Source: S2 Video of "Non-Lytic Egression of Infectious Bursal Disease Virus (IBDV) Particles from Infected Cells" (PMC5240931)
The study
IBDV is a non-enveloped, double-stranded RNA virus of chickens. The authors compare two recombinant viruses differing by a single nucleotide, one that makes the non-structural protein VP5 (WT) and one that does not (VP5-KO), to test what VP5 does during virus replication, release and spread in QM7 cells (quail muscle myoblasts).

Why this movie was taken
It is the WT-virus part of a real-time cell death assay that also filmed mock-infected and VP5-KO-infected cultures. A preconfluent QM7 monolayer was infected at 3 PFU per cell, washed after virus adsorption, and kept in medium with IncuCyte Cytotox Green. This dye cannot enter cells with an intact plasma membrane; when the membrane is damaged it enters and binds DNA, so damaged cells appear green. Grey shows the cells themselves. Single panel, one field, 10x objective in an IncuCyte ZOOM, one image every 30 min from 0 to 48 h post-infection; the printed clock gives day and time. No scale bar seen in the frames supplied.

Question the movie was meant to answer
Does plasma membrane damage change over time in cells infected with the WT virus, and if so, when and in how many cells?

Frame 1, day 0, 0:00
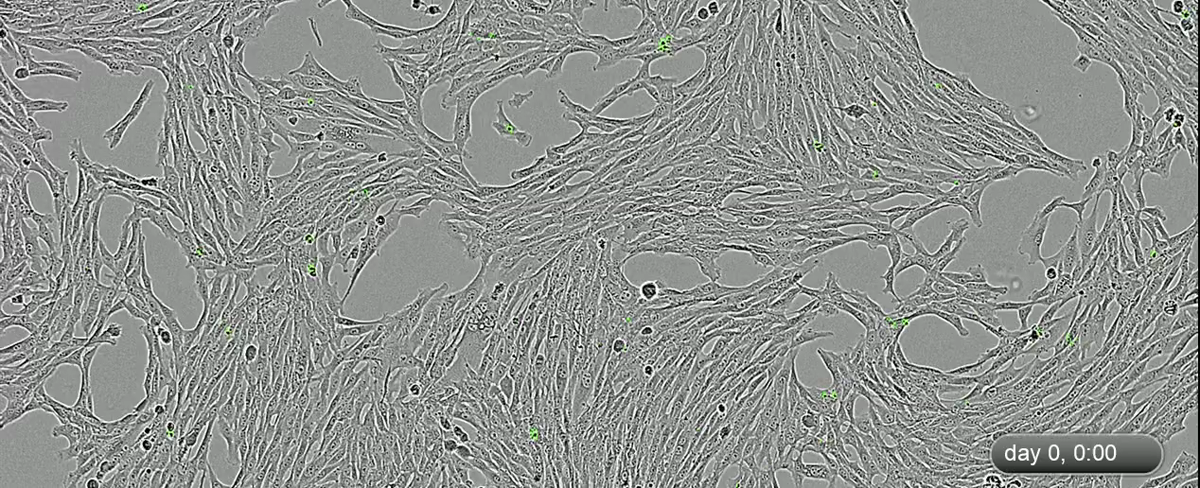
QM7 cells are quail myoblasts, and here they form an adherent, preconfluent sheet in which spindle-shaped cells lie side by side in aligned, swirling bundles, with bare substrate still open between them. Each healthy cell's plasma membrane keeps Cytotox Green away from its DNA, so the dye reports the loss of that barrier, not infection itself. IBDV has no envelope. From other work, it enters by endocytosis, and its polymerase copies the double-stranded RNA genome in the cytoplasm, where new particles assemble. Those particles must then get out, either by rupturing the host cell or by leaving while its membrane is still intact. VP5 has been linked to both cell death and release, so the timing of dye entry matters. At 3 PFU per cell, random adsorption should infect about 95% of cells, so a largely synchronous first round is expected.

At time zero the virus has had no time to cause damage. Almost all cells are flat, spread and dye-free, with nuclei and nucleoli visible in the close-up. The few small dye-positive spots are probably cells or debris damaged by routine culture and washing. Most of the scattered rounded cells exclude the dye; they could be dividing or loosely attached. This is the baseline for later death.

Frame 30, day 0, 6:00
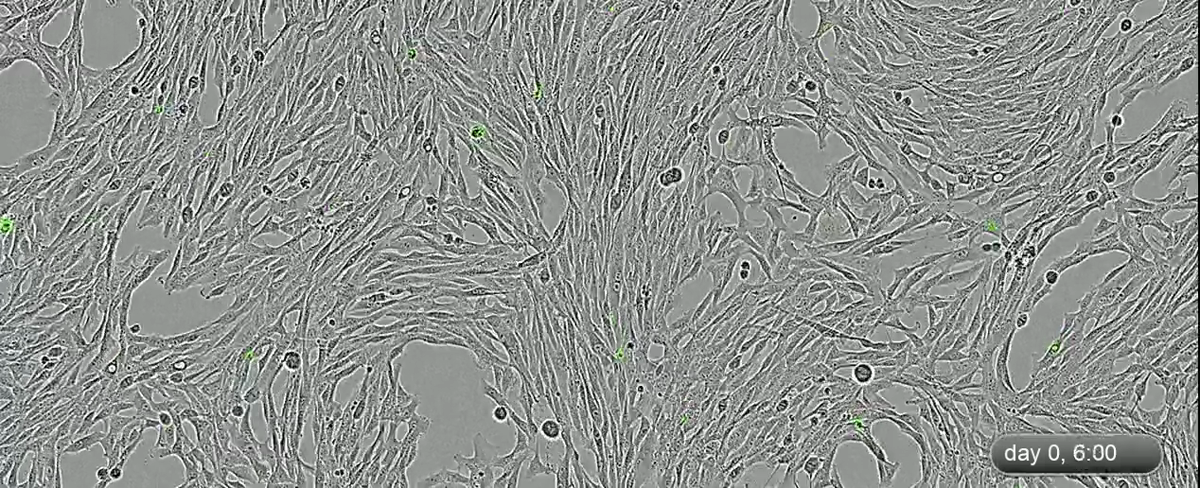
The infected myoblasts keep their plasma membranes intact through the first six hours, even though most should already contain virus. From other work, this is the intracellular phase of IBDV: particles enter, the viral polymerase transcribes the genome, and new proteins, including VP5, begin to accumulate. None of that is visible here, but it evidently does not yet breach the membrane on a large scale.

The sheet stays spread and aligned. The culture shifts in view during the first two hours, so the gaps seem to change, but afterwards the same gaps persist with little closing. Dye entry remains sporadic: one isolated rounded cell in the upper sheet excludes the dye at 2:30, is strongly positive by 3:00 and stays so, and a cell at the far left is already positive by 2:00, while most neighbours exclude the dye. These are probably background deaths, though early viral killing cannot be ruled out. Small rounded cells become somewhat more numerous from about 4:30; most are dye-negative. A similar early rise occurs in the mock-infected culture, so these are more likely dividing or loosely attached cells than infected cells in trouble.

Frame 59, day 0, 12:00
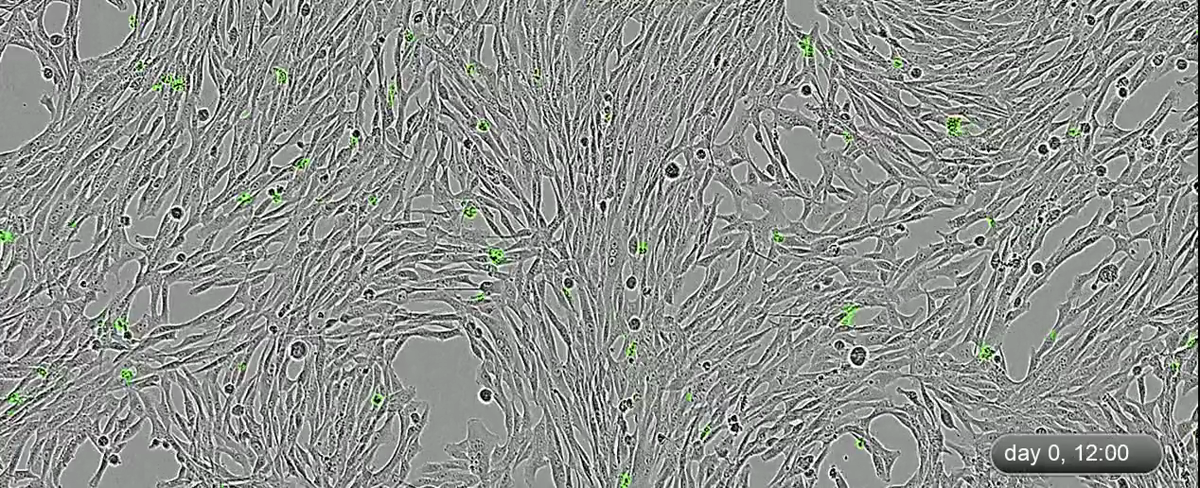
Membrane failure is now becoming more frequent, but it still affects only a small minority of the myoblasts. Dye-stained area stays at its baseline, below 0.1% of the field, until about 8:00, doubles by 8:30, and reaches about 0.35% by 12:00, as dye-positive spots rise from roughly ten to several times that number. They arise singly or in small clusters across the sheet rather than spreading from one focus. Many are compact, rounded bodies with patchy dye, suggesting condensed or fragmented DNA, perhaps from apoptotic cells whose membranes failed late. Because many corpses stay attached, the count is partly cumulative.

Most neighbours remain spread, aligned and dye-free, although nearly all should be infected. Infection therefore does not quickly rupture the membrane, and cells probably differ in viral load or death threshold. From other work, progeny IBDV can already be assembling by this stage, so any particles leaving now might come from intact cells, but the dye cannot show release. The mock-infected culture shows no such rise over the same hours, staying below 0.1%, so most of these deaths are probably caused by the virus, although each condition is only one field.

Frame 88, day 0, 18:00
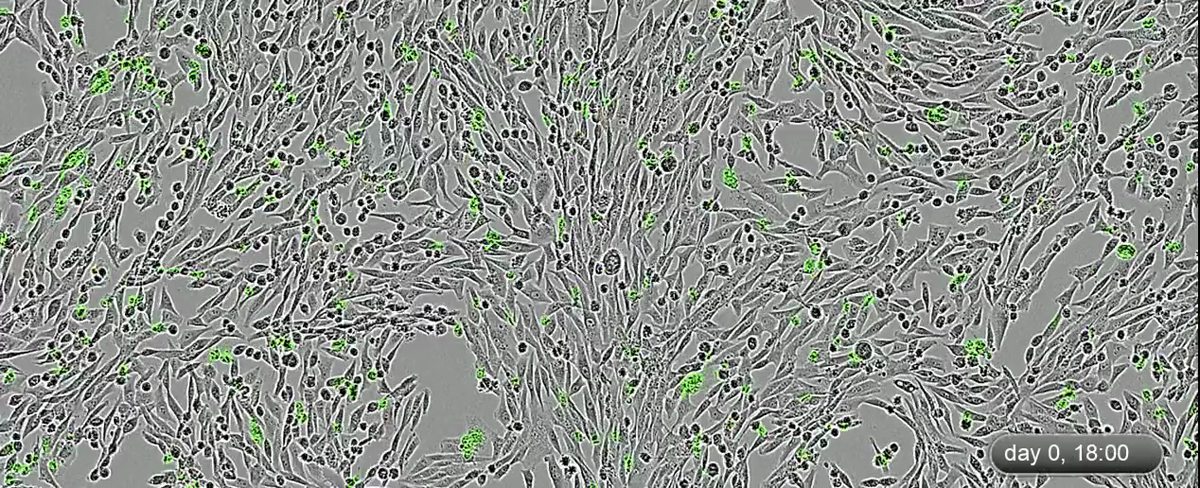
The infection now passes into overt cytopathic effect: the myoblasts lose their grip on the substrate and on each other faster than they lose membrane integrity. The sheet changes little until about 14:30, apart from scattered new deaths. Between 14:30 and 16:00 small, dark rounded cells begin to multiply, and by 18:00 hundreds lie across the whole field, while the remaining spindle cells are thinner and separated by newly opened gaps. So broad and near-synchronous an onset fits a single round of infection at high multiplicity, and is far too extensive for mitotic rounding; the mock-infected sheet stays spread.

Dye-positive cells also increase severalfold, but most rounded cells still exclude Cytotox Green. Cytoskeletal collapse and detachment thus seem to precede membrane rupture, probably through apoptosis followed by secondary membrane failure. One large, granular cell beside a gap, already contracted and dye-free at 12:30, is strongly positive by 13:00, so an individual membrane can fail within half an hour. In the companion VP5-KO culture the cells also round up and some take up dye by 18 h, so VP5 is not strictly required for either change, though one field of each cannot show whether it alters the rate.

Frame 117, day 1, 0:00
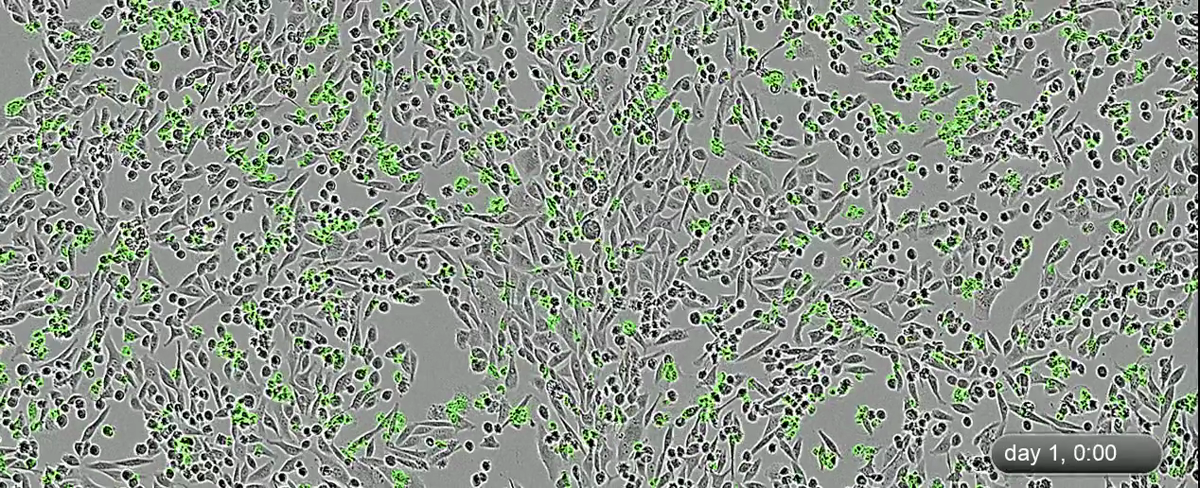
The myoblast sheet is now breaking up, and membrane failure is catching up with the rounding that began earlier. Between 18:00 and 24:00 the surviving spindle cells shorten into stubby or teardrop forms, the aligned bundles dissolve and the gaps widen, so tension and adhesion are being lost almost everywhere. The densest central bundle keeps its alignment longest.

Dye-stained area about triples in these six hours, from roughly 1.2% to 3.9% of the field, and the rise steepens after about 22:30. In the close-up, a dark, lobed cluster that largely excludes the dye at 19:00 gains stained neighbours by 20:00 and has stain around its edges by 24:00, consistent with rounding first and leaking hours later. Many clusters resemble bunches of small spheres, probably apoptotic blebs and bodies, so the small round objects I earlier treated as cells may overstate the number of dying cells.

Even at 24 h, many rounded and most still-spread cells exclude the dye. Death is therefore staggered over many hours, despite probable near-synchronous infection. Leaky cells could now shed virus, but release remains unseen.

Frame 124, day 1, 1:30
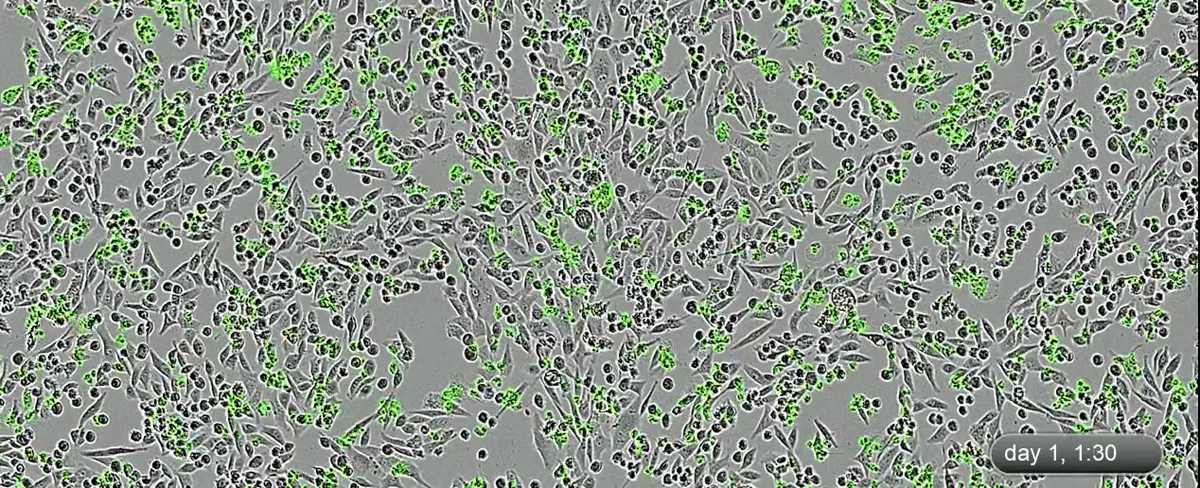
The myoblasts keep dying cell by cell, with no sudden wave: in 90 minutes Cytotox Green-positive clusters rise only modestly, while more spindle cells round up and the dense central bundle, until now the most orderly, starts to loosen there too.

Individual membranes, by contrast, can fail quickly. In the close-up, a dark, knobbly group in the upper sheet is largely dye-free at 0:30 but broadly stained by 1:00 and stays so. A cluster beside the large round cell in the central bundle also becomes positive by 1:00. The round cell itself still excludes the dye, so neighbours sharing the same medium and virus differ in when they fail. This fits blebbing cells that stay sealed until a late breach, probably secondary necrosis after apoptosis, since no phagocytes are there to clear them. Direct lytic rupture of some cells remains possible. Many rounded and spread cells still exclude the dye, so the culture's slow rise probably reflects staggered onset more than slow leakage.

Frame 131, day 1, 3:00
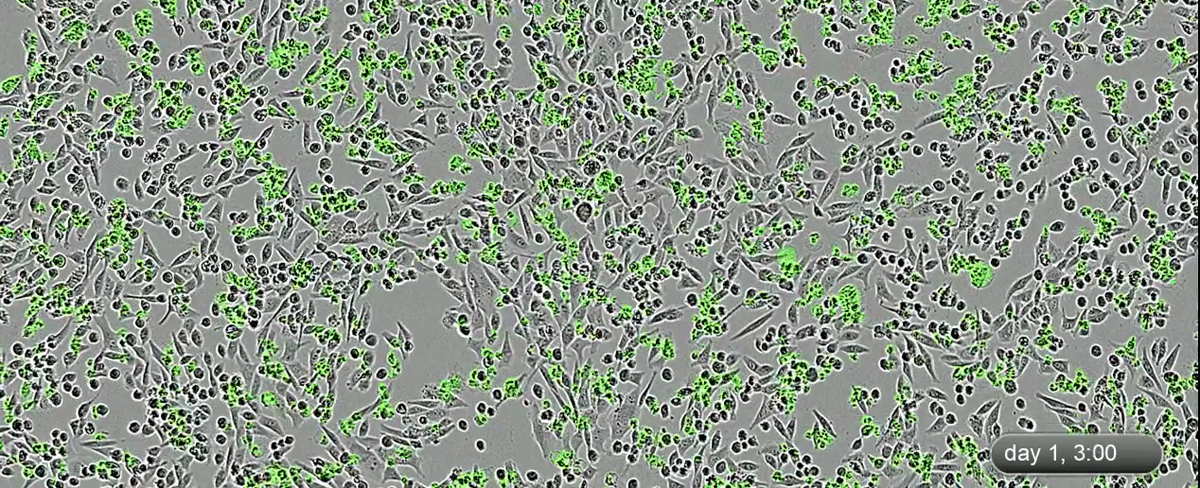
The myoblasts still fail cell by cell, but the culture is now in the steep part of its decline: dye-stained area grows by about a third in these 90 minutes, from roughly 4.7% to 6.3% of the field, spread across the whole sheet. The clearest single event is a large, densely granular round body in the right-central sheet. It excludes Cytotox Green at 1:30, is stained across most of its area by 2:00, and stays so to 3:00, so its membrane passed from sealed to leaky within one imaging interval. It was already packed with bead-like lobes beforehand, which again puts fragmentation or blebbing before the breach.

A second cell looks different. By 3:00 a smooth, hazy dye-positive patch appears beside an already stained cluster, where there was no such signal at 2:30. This might be DNA spreading from a ruptured, more lytic cell, though out-of-focus material could look similar.

The large round cell in the central bundle still largely excludes the dye, as do many spindle and rounded cells, so at 27 h much of the infected population remains sealed. The dye cannot show whether these cells are already releasing virus.

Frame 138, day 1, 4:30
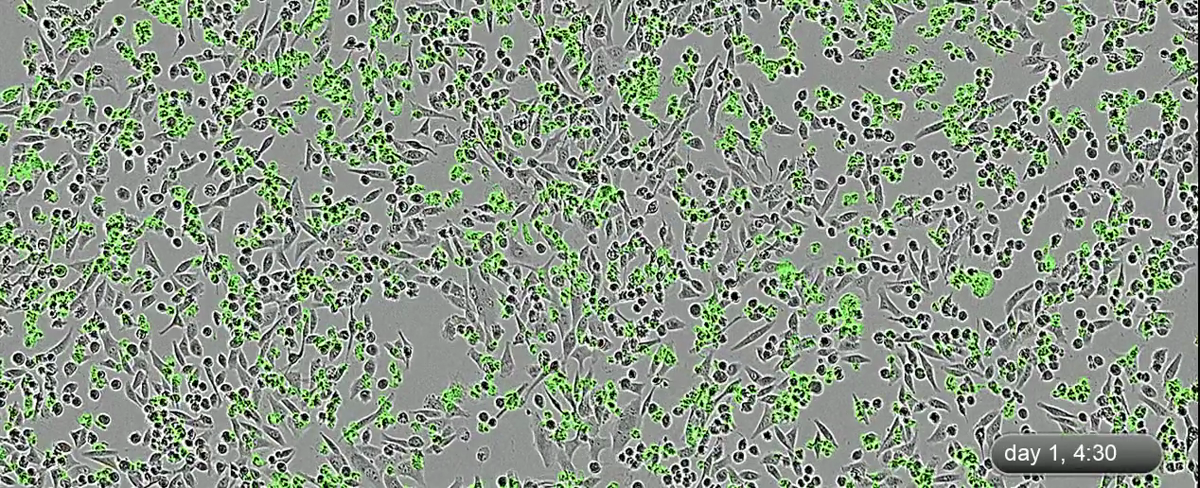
The myoblasts keep dying in a staggered sequence, and one cell now seems to pass through its final steps within about an hour. Near the left side of the sheet, a granular cell with a thin tail at 3:00 is rounded by 3:30 and knobbly by 4:00, and appears partly stained by 4:30. So blebbing can precede the leak by only about half an hour, and the hours-long delay I described earlier does not apply to every cell. Yet a dark, lobed cluster nearby stays mostly dye-free throughout, so the sealed phase varies widely.

A broad, hazy dye-positive patch also appears at the far left between 3:30 and 4:00 and persists. The similar patch first seen at 3:00 also remains, making a brief focus artefact less likely. These patches may be DNA spilled from ruptured cells, perhaps a second, more lytic ending alongside blebbing. Overall, dye-positive clusters increase only modestly, and many spread cells remain sealed.

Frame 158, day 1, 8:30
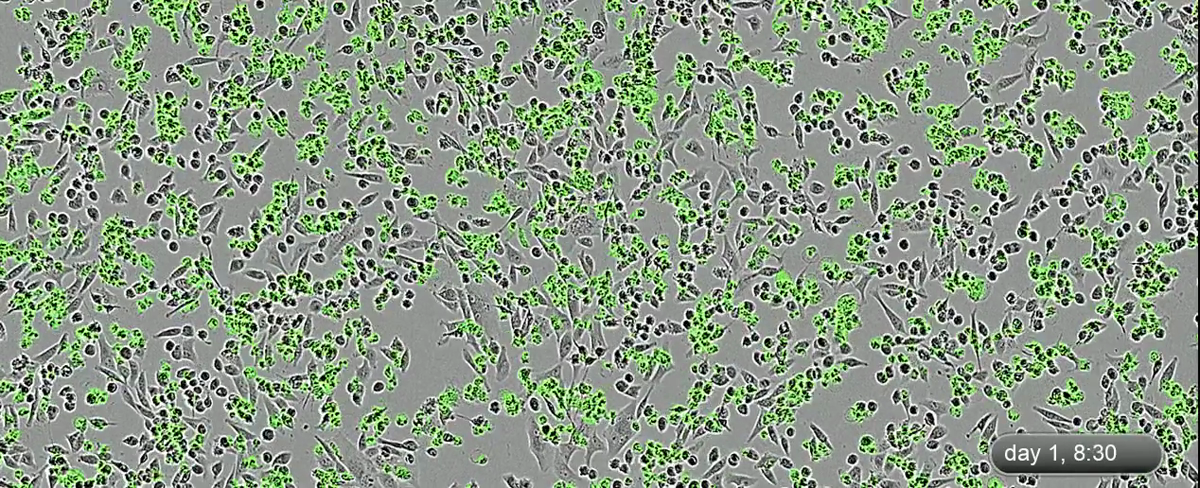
The myoblasts now lose most of their shared architecture, while membrane failure still spreads through scattered cells with no sudden wave. By 8:30 the central bundle has largely broken into rounded clusters and isolated spindle or flat cells, with a few short aligned groups left, and dye-stained area has grown by about half since 4:30.

Several central cells show how long the sealed phase can last. A dark, lobed body, round since about 23:00 on day 0, still excludes Cytotox Green at 7:00 but is stained by 8:00. Above it, a large round cell is sealed at 8:00 and stained by 8:30. Both support rounding or blebbing first, then a fast breach.

A third cell shows that rounding is not always a one-way step. The lower of the two large round cells in this bundle contracted at about 17:00 to 18:00 on day 0 and stayed round and sealed for ten hours; between about 4:00 and 5:30 it flattens again and then remains spread, full of vesicle-like structures and largely dye-free through 8:30. These may be vacuoles from stressed endosomes, on which birnaviruses are known to replicate (PMC11884790). Many rounded and spread cells remain sealed at 32.5 h.

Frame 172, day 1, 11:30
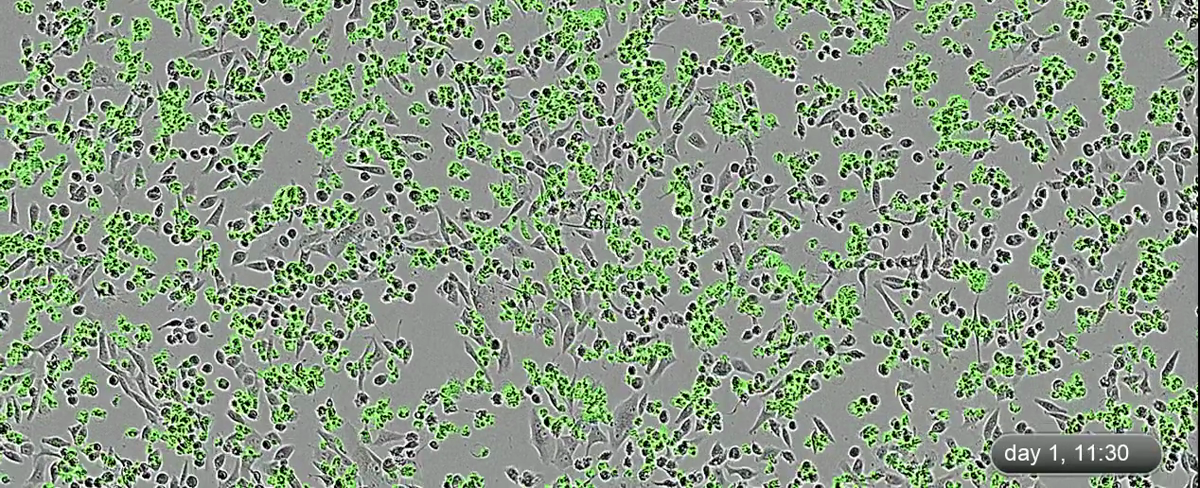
The infected myoblasts keep leaking one by one, and Cytotox Green-positive clusters thicken only modestly by 35.5 h, from roughly 11% to 12.5% of the field, again with no sudden wave.

In the close-up, a knobbly, bubble-like group near the lower left is mostly dye-free at 8:30 and partly stained by 9:30 to 10:30. A smooth, intense dye-positive patch lies over it at 11:00 only. The lobes inside the patch were stained before and look the same after, and no cell beside them swells or disappears, so this is more likely floating stained material or an imaging fault than a cell bursting.

The flattened, vesicle-filled cell farther up contracts again from about 9:00, pulls out long thin processes and is visibly vacuolated by 9:30 to 10:30, yet stays sealed at 11:30. This cell has now rounded, spread and contracted again without leaking, so neither contraction nor vacuolation fixes the time of breach.

Other surviving spindle cells still change shape, and short aligned groups remain. These survivors may be slow-progressing or late-infected cells.

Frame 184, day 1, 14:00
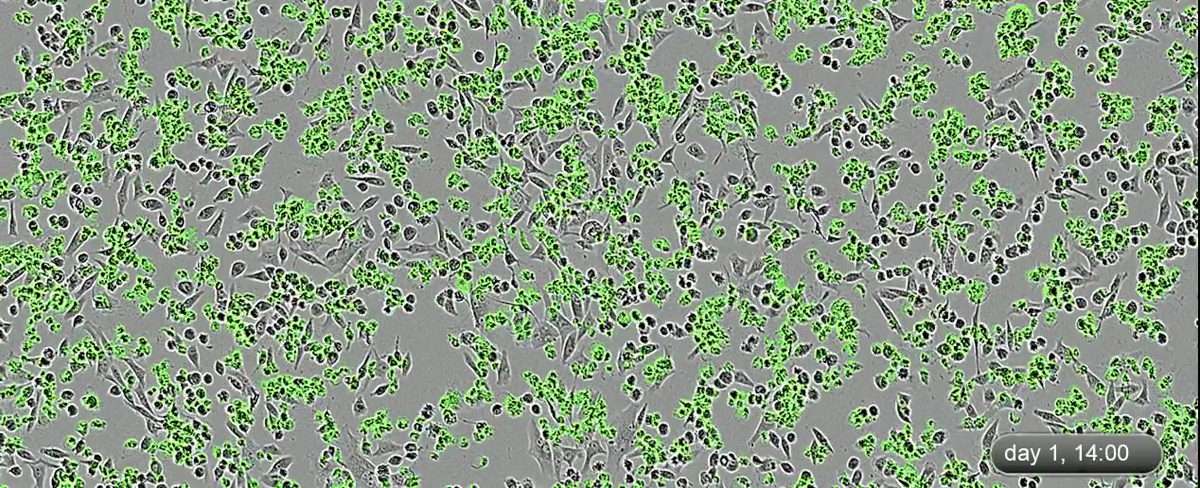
The infected myoblasts are still failing singly, and the dye-stained area keeps climbing from 35.5 to 38 h, by about a sixth, to roughly 14.5% of the field. The culture is still adding new breaches at about the pace of the previous three hours, rather than having stopped.

On the left side of the sheet, a pair of dark rounded cells is mostly dye-free until about 12:30. By 13:00 their cluster is broadly stained, with a hazy dye-positive fringe that is still there at 14:00. This fits a fast breach with DNA spilling out, so rounding and rupture may be stages of one death rather than the two separate endings I suggested.

Other cells hold out. A row of rounded cells above excludes the dye throughout, and a granular cell below them becomes round with a clear, ring-like interior by 12:30, yet stays sealed. Such swelling probably reflects vacuoles or stressed membranes. These sealed cells might already be releasing virus, but the dye cannot report that.

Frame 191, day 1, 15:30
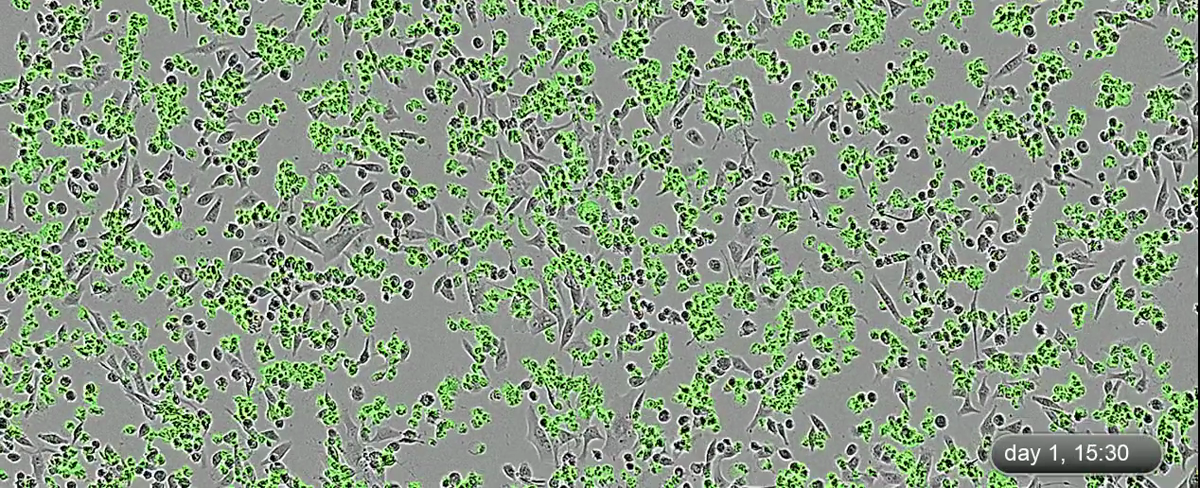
The infected myoblasts are still dying one at a time, and the large vacuolated cell near the centre now shows how a long sealed phase can end. This is the cell that first rounded at about 18:00 on day 0, later re-spread and then contracted again. At 14:00 it is round and ballooned, with ring-like internal structures, and still excludes Cytotox Green. By 14:30 dye fills most of its area, and the swollen, granular body stays stained through 15:30. Its membrane held for about 20 hours after the first rounding and then failed within one imaging interval, without the cell first breaking into separate beads. This looks more like swelling and rupture than apoptotic blebbing. In chicken fibroblasts IBDV can trigger lytic, gasdermin E-dependent death downstream of caspase-3 (PMC13471472), so apoptotic signalling and rupture need not be alternatives, but nothing here reports that pathway.

Flat, vesicle-filled cells just below it and several dark rounded cells remain largely dye-free at 39.5 h. Overall dye coverage barely changes, at about 15% of the field, so few new breaches are now being added.

